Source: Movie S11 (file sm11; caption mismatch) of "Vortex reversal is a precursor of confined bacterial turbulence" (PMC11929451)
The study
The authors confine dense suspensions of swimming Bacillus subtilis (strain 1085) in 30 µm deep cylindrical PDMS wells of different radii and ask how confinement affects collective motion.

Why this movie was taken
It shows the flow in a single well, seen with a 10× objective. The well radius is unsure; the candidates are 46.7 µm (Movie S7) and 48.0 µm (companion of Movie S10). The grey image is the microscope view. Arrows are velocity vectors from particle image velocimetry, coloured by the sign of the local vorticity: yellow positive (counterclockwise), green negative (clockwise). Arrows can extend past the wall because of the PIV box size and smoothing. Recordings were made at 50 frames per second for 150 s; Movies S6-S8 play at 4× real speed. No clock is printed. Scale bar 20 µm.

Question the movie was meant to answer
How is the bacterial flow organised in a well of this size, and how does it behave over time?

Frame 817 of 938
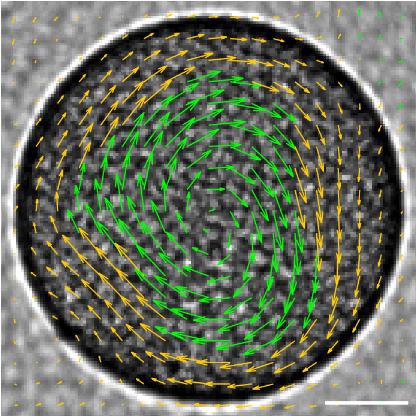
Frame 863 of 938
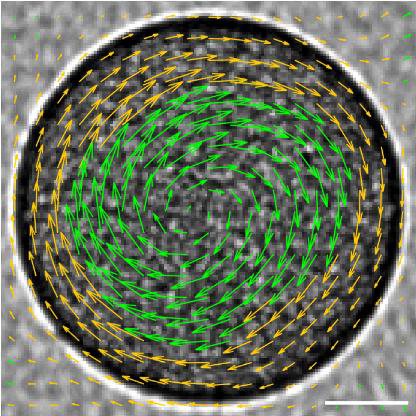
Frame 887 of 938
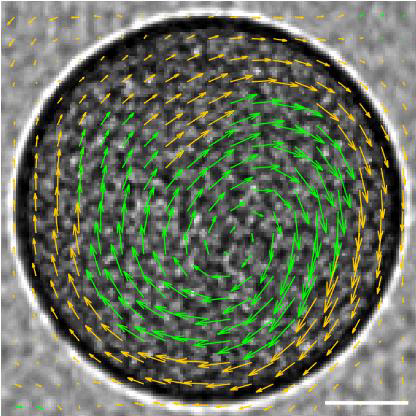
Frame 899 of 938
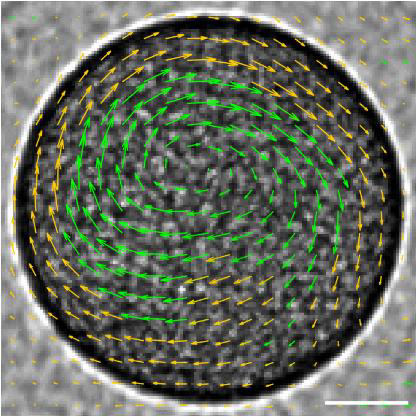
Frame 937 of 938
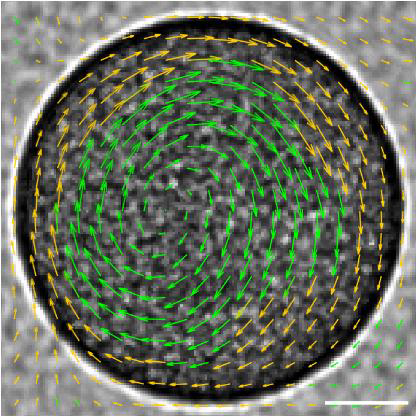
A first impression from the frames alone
A slow pocket travels around the wall faster than the cells circulate. At 887 the cells at upper left are slow and the core lies to the lower right; at 899 the slow region is at lower right and the core has moved to upper left of centre; by 910 the vortex is nearly centred. The notes put this at about half a turn in 2 s, while the cells' own circulation would cover about an eighth of a turn. Inference: a rotating one-sided wave of alignment loss and recovery, since material carried by the flow could not keep up. Such a wave could be the linear precursor of reversal.

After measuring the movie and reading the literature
Lopsided bacterial vortex precesses faster than measured flow
In the three wells of swimming bacteria measured, when the swirling flow becomes lopsided the lopsidedness tends to travel round the well in the direction of swirling, on average about twice as fast as the smoothed measured flow, but whether it outruns the cells themselves is untested.

The decisive comparison, the wave against the cells' own speed, cannot be made from this movie: only smoothed PIV arrows are available. What follows compares the wave with that measured flow.

A dense drop of swimming bacteria in a small well turns as one vortex. At times the vortex goes lopsided: its centre shifts off axis and the flow slackens on the far side. The first reader saw this slack region cross half the well in about two seconds.

The observation holds. Velocities recovered from the arrows reproduce the paper's Fig. 1F, with a correlation time of 14.4 s against 14.2 s, so this is the 46.7 um reversing well at 0.16 s per frame. Between frames 885 and 907 the core, central stream and slow pocket each made about one clockwise turn (339-380 degrees in 3.5 s); the flow turned 64-74 degrees. That is one event, picked for being striking.

On average it is also a tendency of the vortex. In this well the lopsidedness moves with the vortex at 0.75-0.85 rad/s, against 0.31-0.44 for the flow, and its sense flips with the vortex. Fast half-turns ran with the flow 10 times and against it 0 times here, 19 and 6 at 44.6 um, 5 and 1 at 48.8 um: 34 of 41 in three wells. A quarter of single steps go backwards.

The proposed meaning holds only in part. A rotating one-sided pattern is supported. A herald of reversal is not: 3 of 9 fast turns were followed by a sign change, baseline 44%, and 19 occurred in a well that never reversed. The numbers are small, and growth of the mode before reversals was not tested. Alignment loss cannot be seen.

The mechanism is inferred. The paper's equation moves vorticity at lambda times the flow, with lambda fitted as 1.69 for this well, and couples the one-sided mode to circulation. But my rough fits do not track the speed ratio between wells: 1.70 here, 0.99 at 44.6 um where the ratio is as high, 1.42 at 48.8 um, all sensitive to time step; and one of two simulations barely co-rotates. Smoothing weakens measured flow by perhaps 1.4-1.5x and the arrow scale is uncertain by 1.3x. Together these could remove the whole average excess, though not easily the fivefold one of the marked event.

The paper, the only one I opened, implies this behaviour but, in the parts and figures opened, does not plot the phase or direction of the mode in experiment; supplementary Figs S8-S9 were read as text only. What is new is the measured co-rotation in three wells.

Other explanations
(1) PIV and scale bias alone, the distortion moving with the true flow. By my estimate, smoothing lowers angular speed 1.4-1.5x (published profile 1.05 to 1.56 rad/s at the centre, 0.61 to 0.87 at r = 25 um); the scale uncertainty adds up to 1.3x. Together they can absorb the whole average excess, though not easily the 5x event. Not excluded: 0.25.
(2) Random wandering: against it, 10:0 events, sign flip and null in the main movie. For it, 25-28% backward steps here and 6 of 25 backward events at R = 44.6 um. As the full account 0.05; as added noise certain.
(3) Precursor or trigger of reversal: 3 of 9 fast events were followed by a sign change within 10 s, baseline 44%; R = 48.8 um 3 of 4, baseline 89%; R = 44.6 um 0 of 17, baseline 0. No support, but the numbers are too small to exclude it, and growth of m=1 amplitude before reversals was not tested. 0.05.
(4) Decoding or playback artefact: unlikely, spin matches Fig. 1F, three phase measures agree, no repeated frames among those kept. The three measures share the same decoded arrows, so they are not independent. 0.03.
(5) A wave of alignment loss and recovery, the first reader's mechanism: orientation is not visible, untested. 0.02.

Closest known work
PMC11929451 (source, the only paper opened): same wells, same n=1 mode, and lambda > 1 fitted to this well, which already implies patterns outrunning the flow. Left as new: the sense and rate of the n=1 rotation measured in three wells, including a stable one. PMC6203773 and PMC11481389 (seen in search results, not opened): B. subtilis vortex lattice among pillars, and bacterial turbulence from 2D to 3D; other geometries. arXiv:2304.03306 (Shiratani et al., cited in the supplement) on oscillatory states of confined polar active fluid was not available and is the likeliest place for a simulated precession. Only three searches were run, so absence from print is weakly tested.

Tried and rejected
Two earlier arrow decoders chose too-short arrows and were discarded. Reversal-trigger test: no support (3 of 9 against 44%; 3 of 4 against 89%; 0 of 17). Well-by-well lambda: does not track the speed ratio (1.70, 0.99, 1.42 by central differences; 2.25, 1.53, 1.87 by forward differences). Backward fast half-turns: 0, 6 and 1 in the three wells. Rolled-spin null is uninformative at R = 44.6 um, where spin has one sign. Simulations: co-rotation 0.13 rad per step, 74% of 131 steps in sm06; 0.018 and 58% of 168 in a second simulation found already decoded in the sandbox (folder other9, not opened by the movie tool); rough colour readout and estimated centre, and not compared with flow speed, so only suggestive. sm07 was not measured.

